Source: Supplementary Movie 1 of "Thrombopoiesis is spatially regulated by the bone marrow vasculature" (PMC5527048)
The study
The authors image megakaryocytes, the large bone marrow cells that produce blood platelets, in mice. They combine two-photon microscopy in living animals, light-sheet microscopy of whole cleared bones and computer simulations to ask where these cells sit and how they behave relative to blood vessels and bone.

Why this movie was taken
It is a representative steady-state recording from the skull bone marrow of an anaesthetised, untreated (naïve) wild-type mouse. Green is an injected fluorescent anti-GPIX antibody derivative, which labels megakaryocytes and platelets. Red is the vasculature, labelled with injected anti-CD105 antibody and dextran. There is a single panel after a title card. The authors class the upper cell as vessel-associated and the lower cell as non-vessel-associated. The printed clock (h:min:s) ends at 3:15:41. The related figure gives 1 frame per min; the interval for this file is not stated separately. Scale bar 15 µm.

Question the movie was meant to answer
How do megakaryocytes behave in intact bone marrow over a few hours, in position and shape, and does this differ between the two cells?

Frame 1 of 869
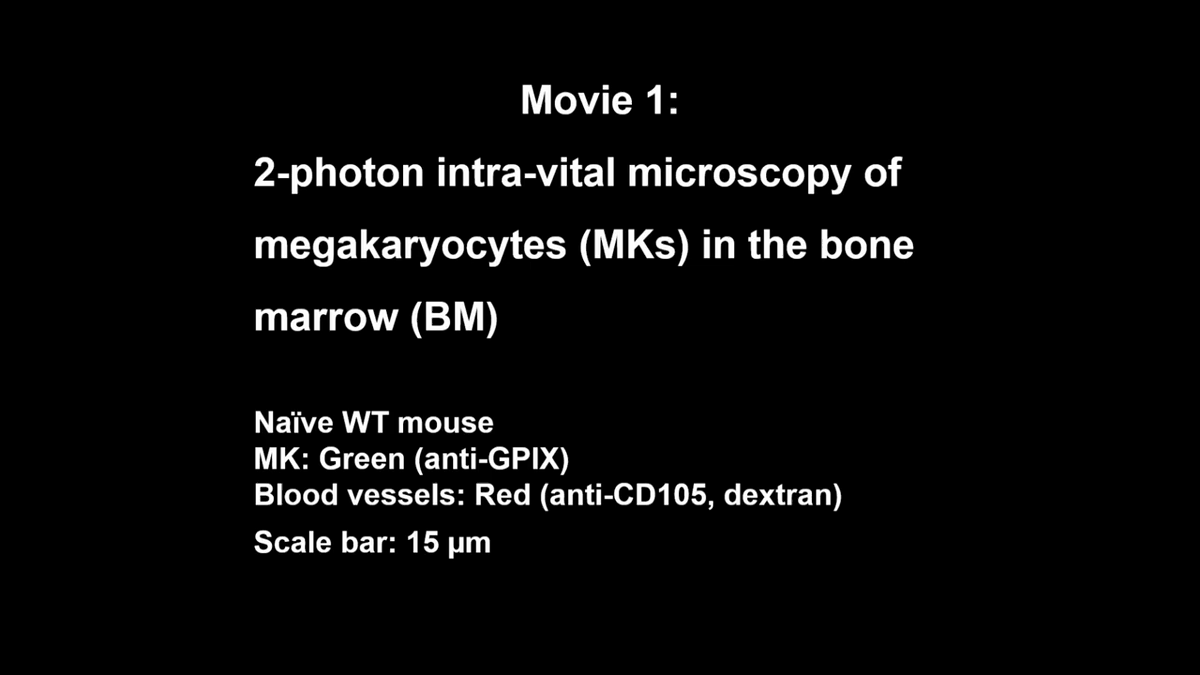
Megakaryocytes are the very large, polyploid marrow cells that make platelets. In skull marrow they sit among densely packed blood-forming cells and a network of sinusoids, wide thin-walled vessels whose endothelium carries CD105. From other work, a mature megakaryocyte next to a sinusoid pushes protrusions or larger fragments through the endothelium, and flowing blood helps break them into platelets. GPIX belongs to the GPIb-IX-V receptor complex for von Willebrand factor and appears on the surface as the lineage matures, so the anti-GPIX derivative should outline megakaryocytes and also mark platelets in the blood. Anti-CD105 marks the vessel wall and dextran the plasma, which together show whether a cell touches a vessel.

One long-standing model has megakaryocytes maturing near bone and then migrating to sinusoids; the alternative is that they mature where they already lie, often already at a vessel. Following one vessel-associated and one non-vessel-associated cell for about three hours tests whether either travels, changes shape or sends out protrusions, though slower movement could escape this window.

This frame is only the title card, so no cell is visible yet. It establishes an untreated wild-type mouse, meaning platelet production should be at baseline, without the extra demand that follows platelet depletion.

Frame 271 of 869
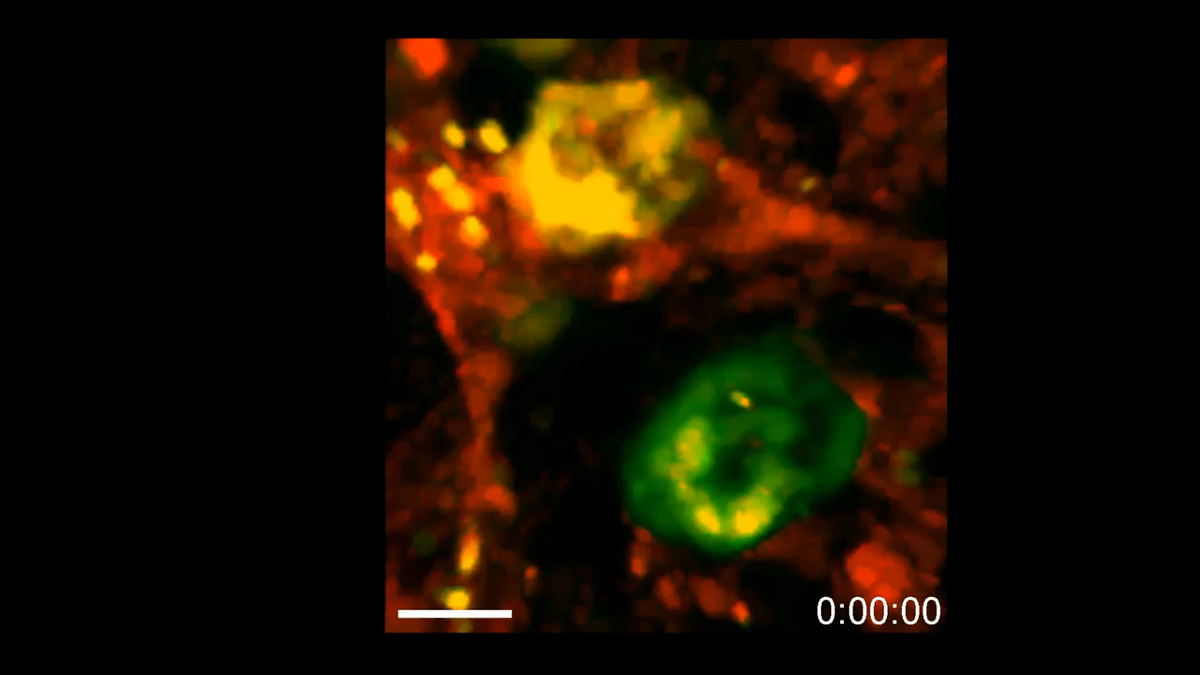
The recording starts here, so this is a baseline: two mature megakaryocytes in different niches, neither with an obvious long protrusion. The upper cell, about 25 µm across, lies against the CD105/dextran-labelled sinusoid, where it could release platelets directly. The lower cell, about 30 µm long, is separated from that vessel by unlabelled marrow, probably packed with other blood-forming cells, although vascular-channel signal comes close to its far side.

GPIX signal fills much of the lower cell instead of just outlining it, as I had expected. Antibody has probably entered the demarcation membranes, the internal reserve for making platelets that opens to the cell surface, or been endocytosed. The dark centre is probably the lobed nucleus. The upper megakaryocyte and the platelet-sized bodies in the vessel are bright in both channels alike, so patches bright in both are explained at least as well by channel overlap as by vascular label taken up into the cell; the lower cell overlaps less in this image. The 3–4 µm bodies in the nearby sinusoid could be large platelets or fragments, but one image cannot show their origin.

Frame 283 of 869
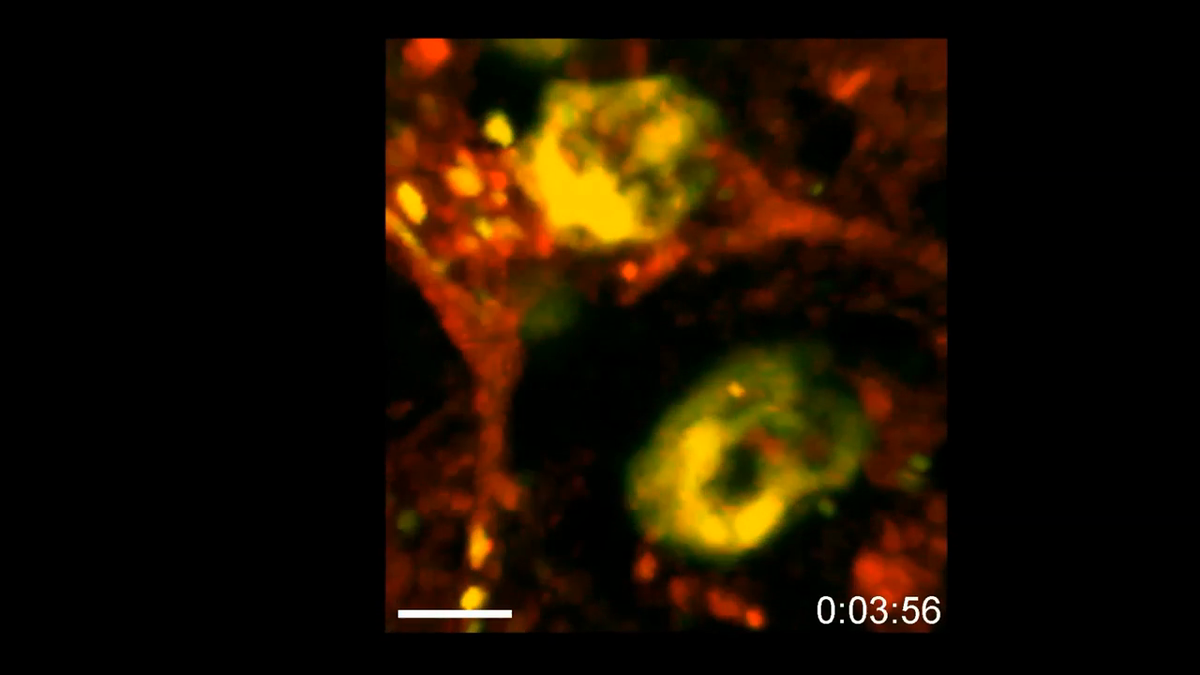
Both megakaryocytes stay where they are during these first four minutes: the upper cell keeps its contact with the sinusoid, the lower one its gap from that vessel, and neither extends a protrusion. The sinusoid beside the upper cell changes much faster. GPIX-positive bodies appear, disappear and regroup between images about a minute apart, and one of a neighbouring pair beside the megakaryocyte is lost while its partner stays. Freely flowing platelets should not be found again a minute later, so the persistent bodies are probably adherent or held in nearly stagnant plasma. None is seen detaching from the upper cell, so they could equally have arrived with the blood.

The lower cell's abrupt change after time zero is almost certainly a highlight on the opening image: its GPIX signal keeps the same pattern while vascular-channel signal appears through the whole cell in one step, and dye uptake would be slower. From then on the two channels rise and fall together inside it, as in the upper cell, so the overlap says little about endocytosis. GPIX signal still surrounds its dark, probably nuclear, centre, consistent with labelled internal membranes.

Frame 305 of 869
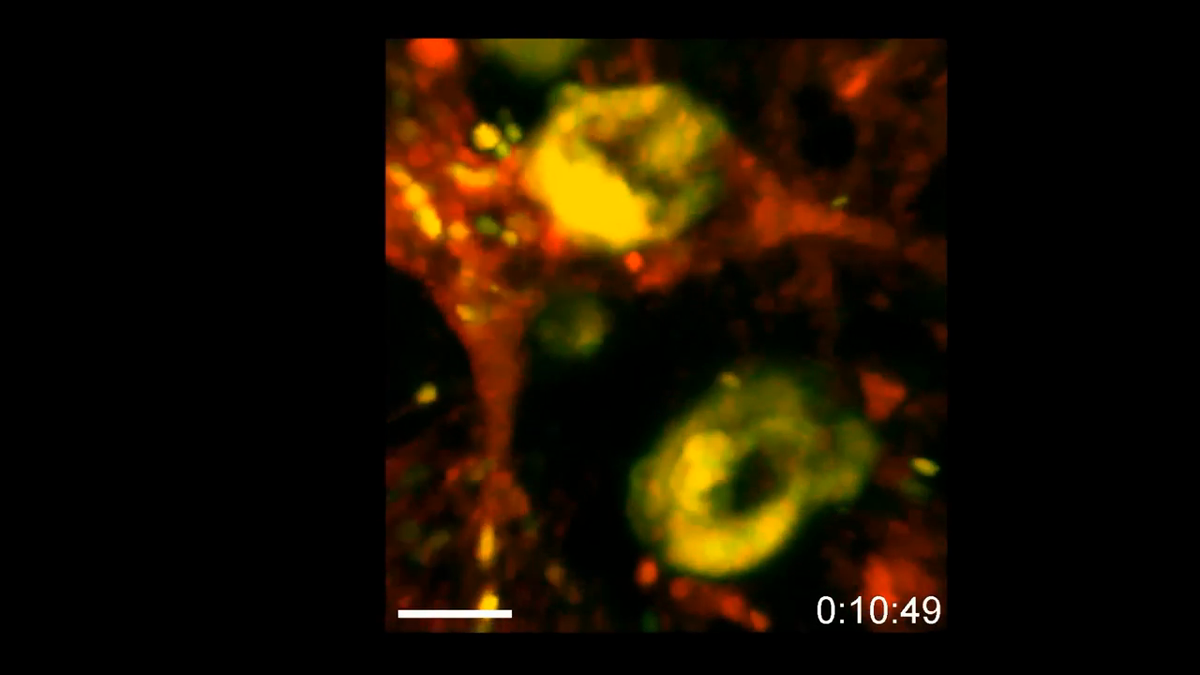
Both megakaryocytes stay in their niches over these seven minutes: the upper cell keeps its sinusoid contact and the lower one its gap from that vessel. Their GPIX patterns shift, with the lower cell's dark, probably nuclear, centre looking larger. At the same time a dim, roughly 10 µm GPIX-positive cell or cell edge below the sinusoid becomes clearer and a vessel branch fades in nearby. A small focal drift explains all of these better than membrane remodelling or migration.

Inside the sinusoid, one elongated GPIX-positive body holds its place for about six minutes, as do two in the narrower vessel below, strengthening the case that some are adherent or held in near-stagnant plasma. Some clock steps repeat the previous image, but these bodies recur in several distinct images, so their persistence is real. Next to the upper cell, a single body resolves into several, probably a rearranging platelet cluster. A thin strand beside this cell, carrying strong vascular signal, is present in a single image (8:51, repeated at 9:50) and gone by 10:49, too brief to call a proplatelet or release.

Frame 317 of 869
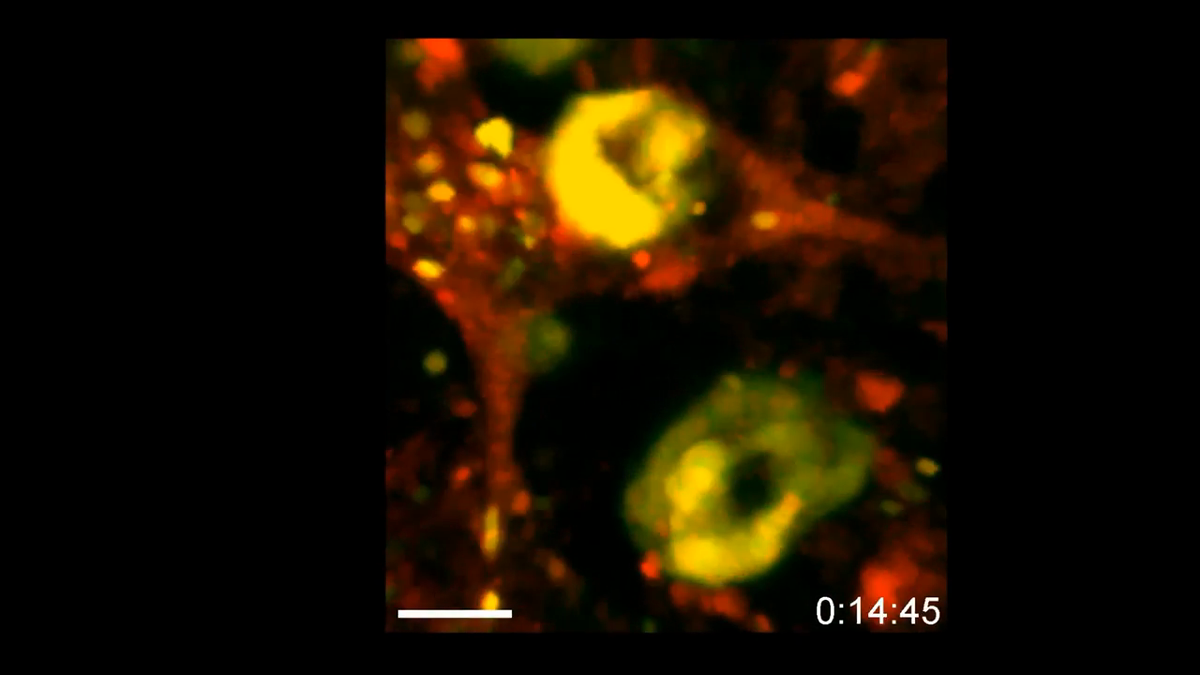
Neither megakaryocyte leaves its place or is seen extending a process, but the sinusoid shows that platelet-lineage fragments can be long as well as rounded. At 11:48 a smooth GPIX-positive strand, at least 19 µm long and 1–2 µm wide, lies along the vessel margin where a row of separate bodies was seen a minute earlier. It is gone by 13:46, when a fainter, bent strand lies near the branch point. The first strand resembles a proplatelet, perhaps from a megakaryocyte outside the view, since it runs out of the field and never connects to the upper cell. A platelet moving during the scan could also leave such a trace. The 12:47 image looks like a repeat, so its lifetime is uncertain.

By 14:45 the upper cell looks about 5 µm narrower, with GPIX concentrated in a crescent around its darker interior. The lower cell changes little in that step, so local contraction or membrane rearrangement is possible, but a small focal shift through a curved cell could look the same.

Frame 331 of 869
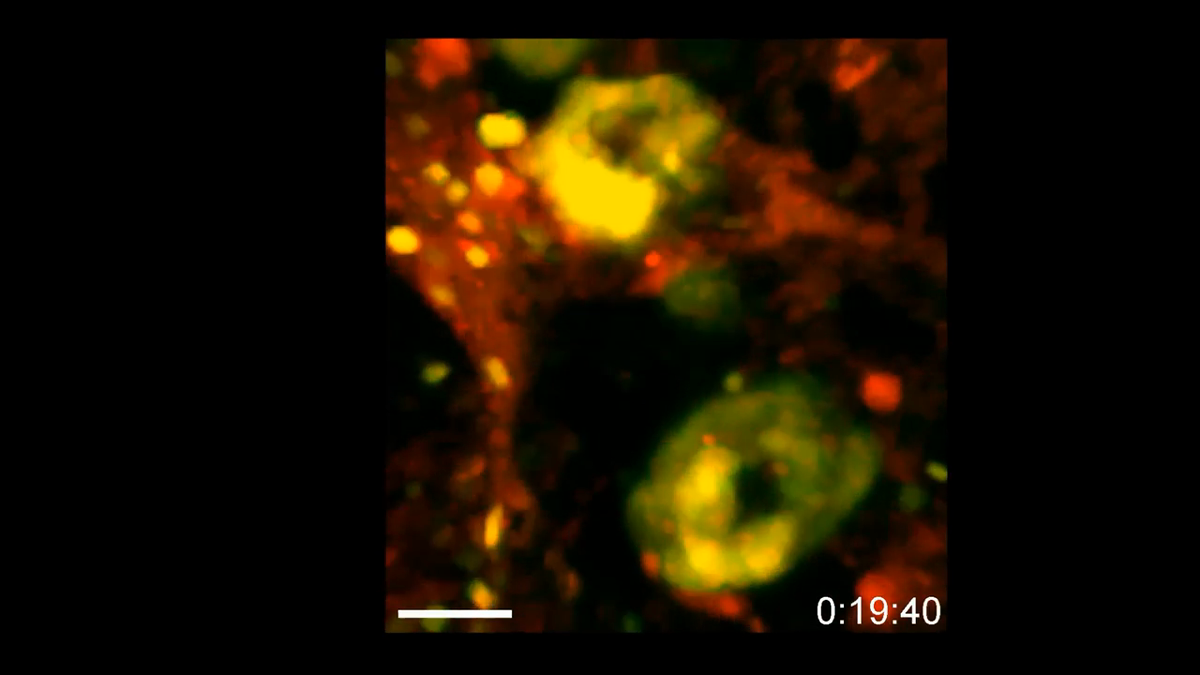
Both megakaryocytes keep their places, but a tapered GPIX-positive strand in the sinusoid ends as what could be a row of fragments. The strand is about 7 µm long at 15:44 and 18 µm at 17:42, with a thicker end and no link to the upper cell. At 19:40 four or so rounded bodies lie along almost the same line. A drifting proplatelet breaking up would do this, but so would new platelets arriving in the unseen minute, and the 18:41 image is a repeat.

The upper cell is back to about 25 µm wide by 15:44, so its earlier narrowing was more likely a focal shift than contraction.

A dim, rounded cell sits at the branch until 15:44 and by 17:42 lies about 17 µm away beneath the upper megakaryocyte, where it then stays; its old site is empty. At roughly 8 µm/min this is probably one migrating leukocyte that is autofluorescent or carries antibody, although a second cell entering the plane as the first left cannot be excluded. If it moved, focal drift alone did not explain its earlier appearance, and the megakaryocytes' immobility stands out.

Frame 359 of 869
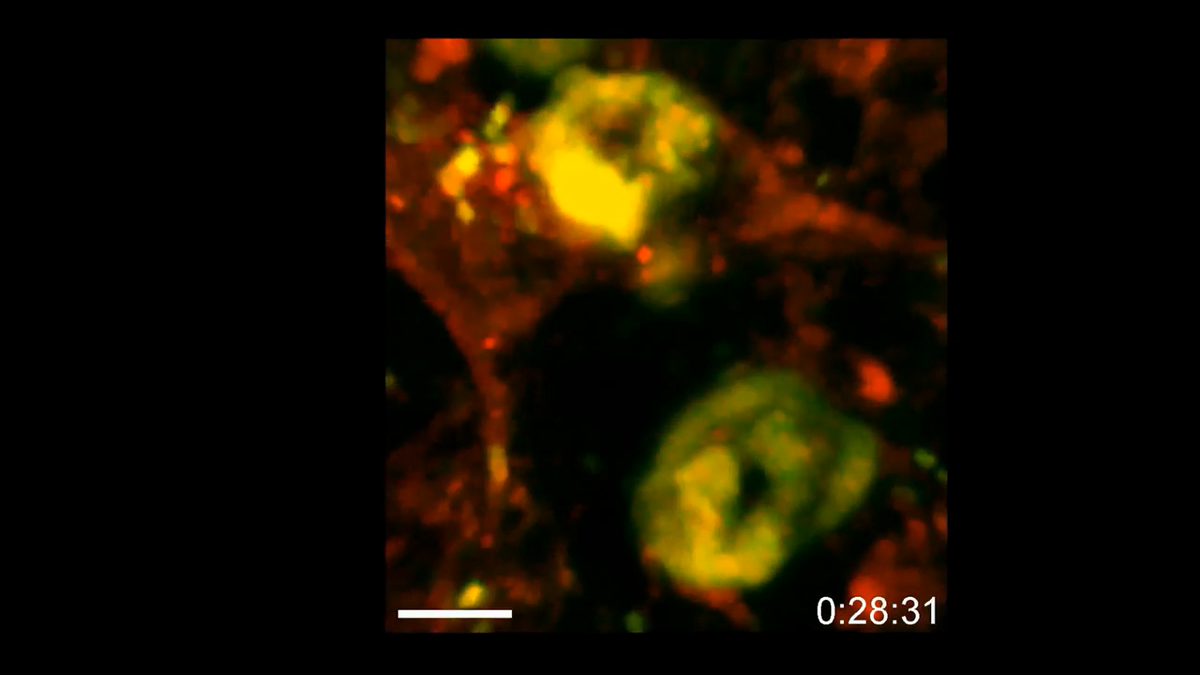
Both megakaryocytes stay in their niches with nearly constant outlines, and neither is seen extending a process, while platelet-lineage bodies in the sinusoid continue to turn over. At 22:37 a tapered GPIX-positive strand about 14 µm long lies inside the vessel. A minute later it is about 10 µm long, thicker and only a few micrometres away, and by 25:34 it is gone. Persistence across two clearly different images favours a real proplatelet-like fragment over a trace left by a fast platelet. It may have bent, retracted or tilted out of focus, and it never connects to the upper cell.

The large bright body beside that cell holds its place for about six minutes, then is lost by 26:33, as an adherent platelet or fragment might when it lets go. By 28:31 the lower sinusoid has few GPIX-positive bodies left, so flow has probably carried many away, though a focal change could contribute.

The dim cell below the upper megakaryocyte now stays within several micrometres, so my migrating-leukocyte reading holds only if it has slowed.

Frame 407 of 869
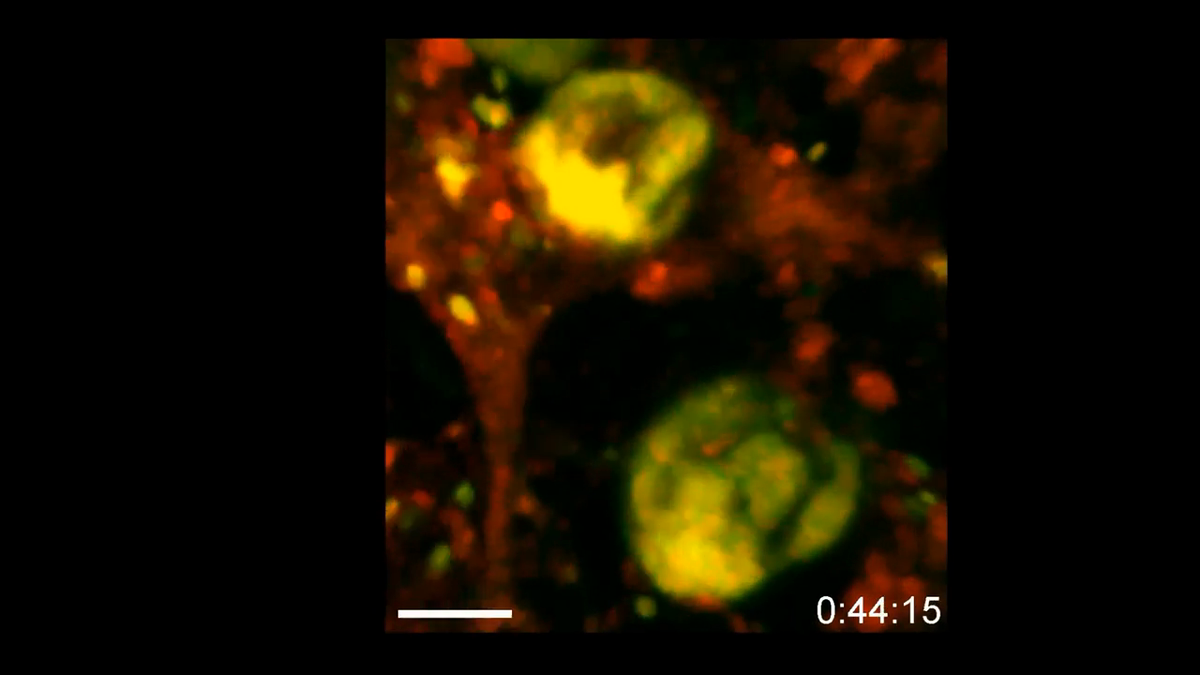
Both megakaryocytes stay in their niches for these 16 minutes, although the lower cell's profile shifts about 2 µm toward the sinusoid branch as its far edge recedes about 4 µm. The upper cell and the branch hardly move. The lower cell also develops a longer dark cleft beside a peripheral lobe while the branch below becomes more continuous, so a slow change of plane is likelier than migration or internal rearrangement.

At 32:27 (image repeated at 33:26) a GPIX-positive wedge about 6 µm long touches the upper cell's sinusoidal side. It is absent at 31:28 and gone by 34:25, when only thinner bodies lie along the vessel nearby, so it could be a short bud or a platelet fragment that briefly stuck there; no release is visible.

A bright cluster beside this cell stays within about 2 µm of one spot while changing shape, probably adherent platelets exchanging members or rearranging. A curved, roughly 7 µm strand at the branch, by contrast, is gone within two minutes.

The dim cell beneath the upper megakaryocyte lies about 14 µm away on that cell's far flank by 30:29, one image after its last sighting in the old place, and has left view by 34:25. Stop-and-go movement like this favours a migrating leukocyte.

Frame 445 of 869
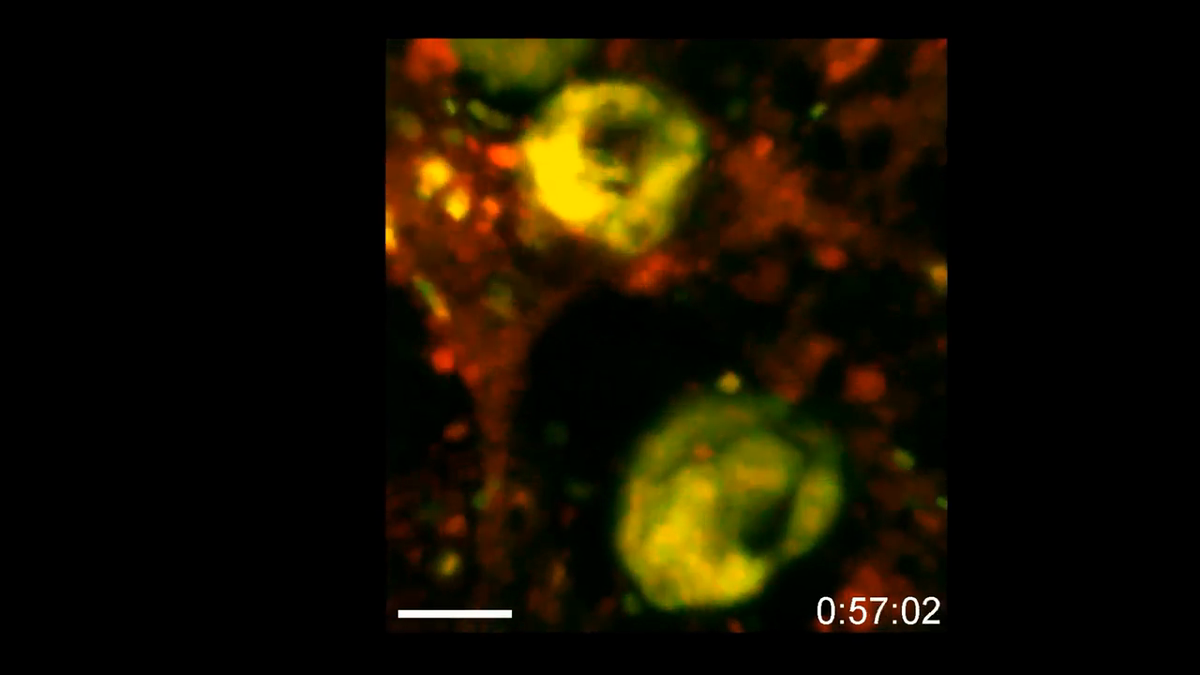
Both megakaryocytes hold their niches, so neither migrates in this quarter of the recording, and neither sends out a visible protrusion. The upper cell stays about 25 µm wide until 53:06, shrinks to about 21 µm at 55:04 with a bright GPIX rim around its dark interior, and is almost back by 57:02. The same reversible pattern appeared at 14:45, so the optical plane probably slips through another level of a curved cell. The lower cell's dark cleft widens only at 57:02, when the narrow sinusoid branch also fades, again favouring focus over nuclear movement.

In the sinusoid, GPIX-positive strands of about 6–10 µm keep coming and going, and none joins the upper cell. The platelet cluster beside that cell persists but separates into distinct bodies.

A 3 µm GPIX-positive body stays at the lower cell's edge from 49:10 and is set slightly apart by 57:02. It could be a fragment or a platelet in an out-of-plane vessel; no release is seen.

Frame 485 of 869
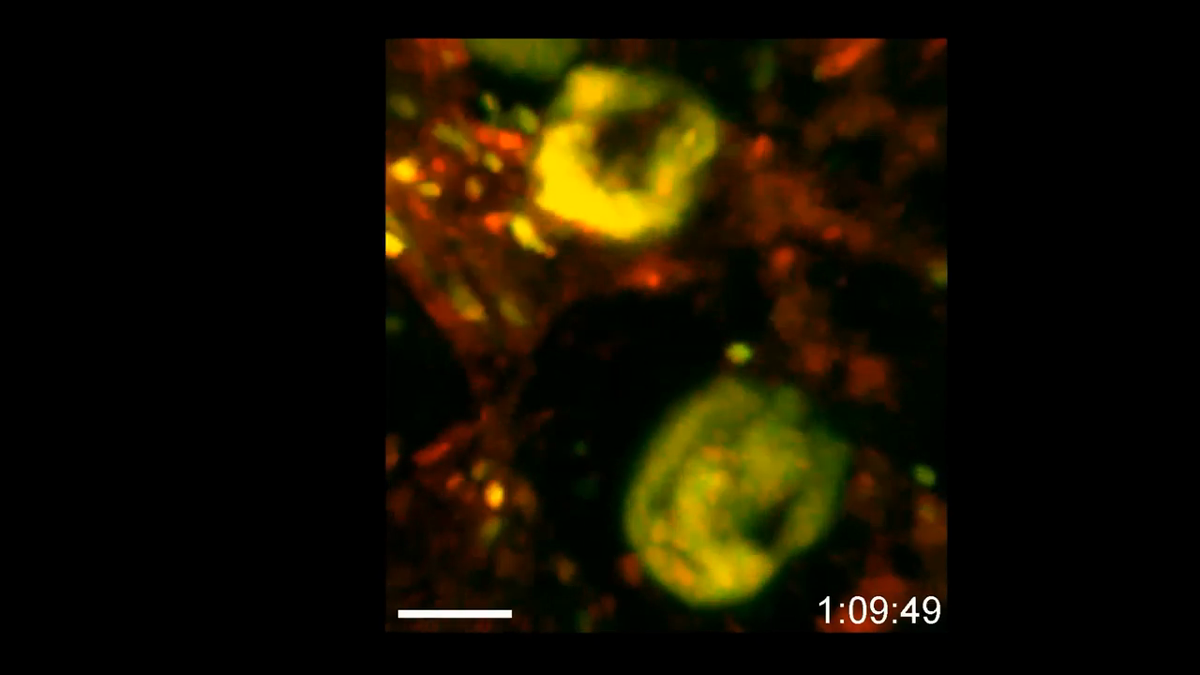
Both megakaryocytes still hold their niches, now past an hour, while the platelet-lineage population in the sinusoid changes over again. Over the 13 minutes both cells shift together by only 1–2 µm, which fits drift better than migration. At 1:04:54 the upper cell again looks like a compact GPIX-rich ring about 22 µm wide, then regains its broader, paler flank by 1:09:49. This third round trip supports my focal explanation.

The long-lived cluster beside that cell merges from two bodies into one clump by 1:00:58 and now lies about 5 µm farther from the megakaryocyte than half an hour earlier. By 1:08:50–1:09:49 a single bright body sits another 2–3 µm along, near the field edge, and is probably what remains of it. Adherent platelets sliding slowly along the wall would do this, since the vessel itself barely moves. By 1:09:49 several other GPIX-positive bodies lie elongated along the vessel, including a tapered one about 8 µm long close to the upper cell but unconnected to it. Their shared alignment suggests flow is orienting them or smearing them during the scan, so shape alone is weaker evidence for proplatelets than I implied.

The small body by the lower cell persists, now about 2 µm clear of it. No tether or release is visible.

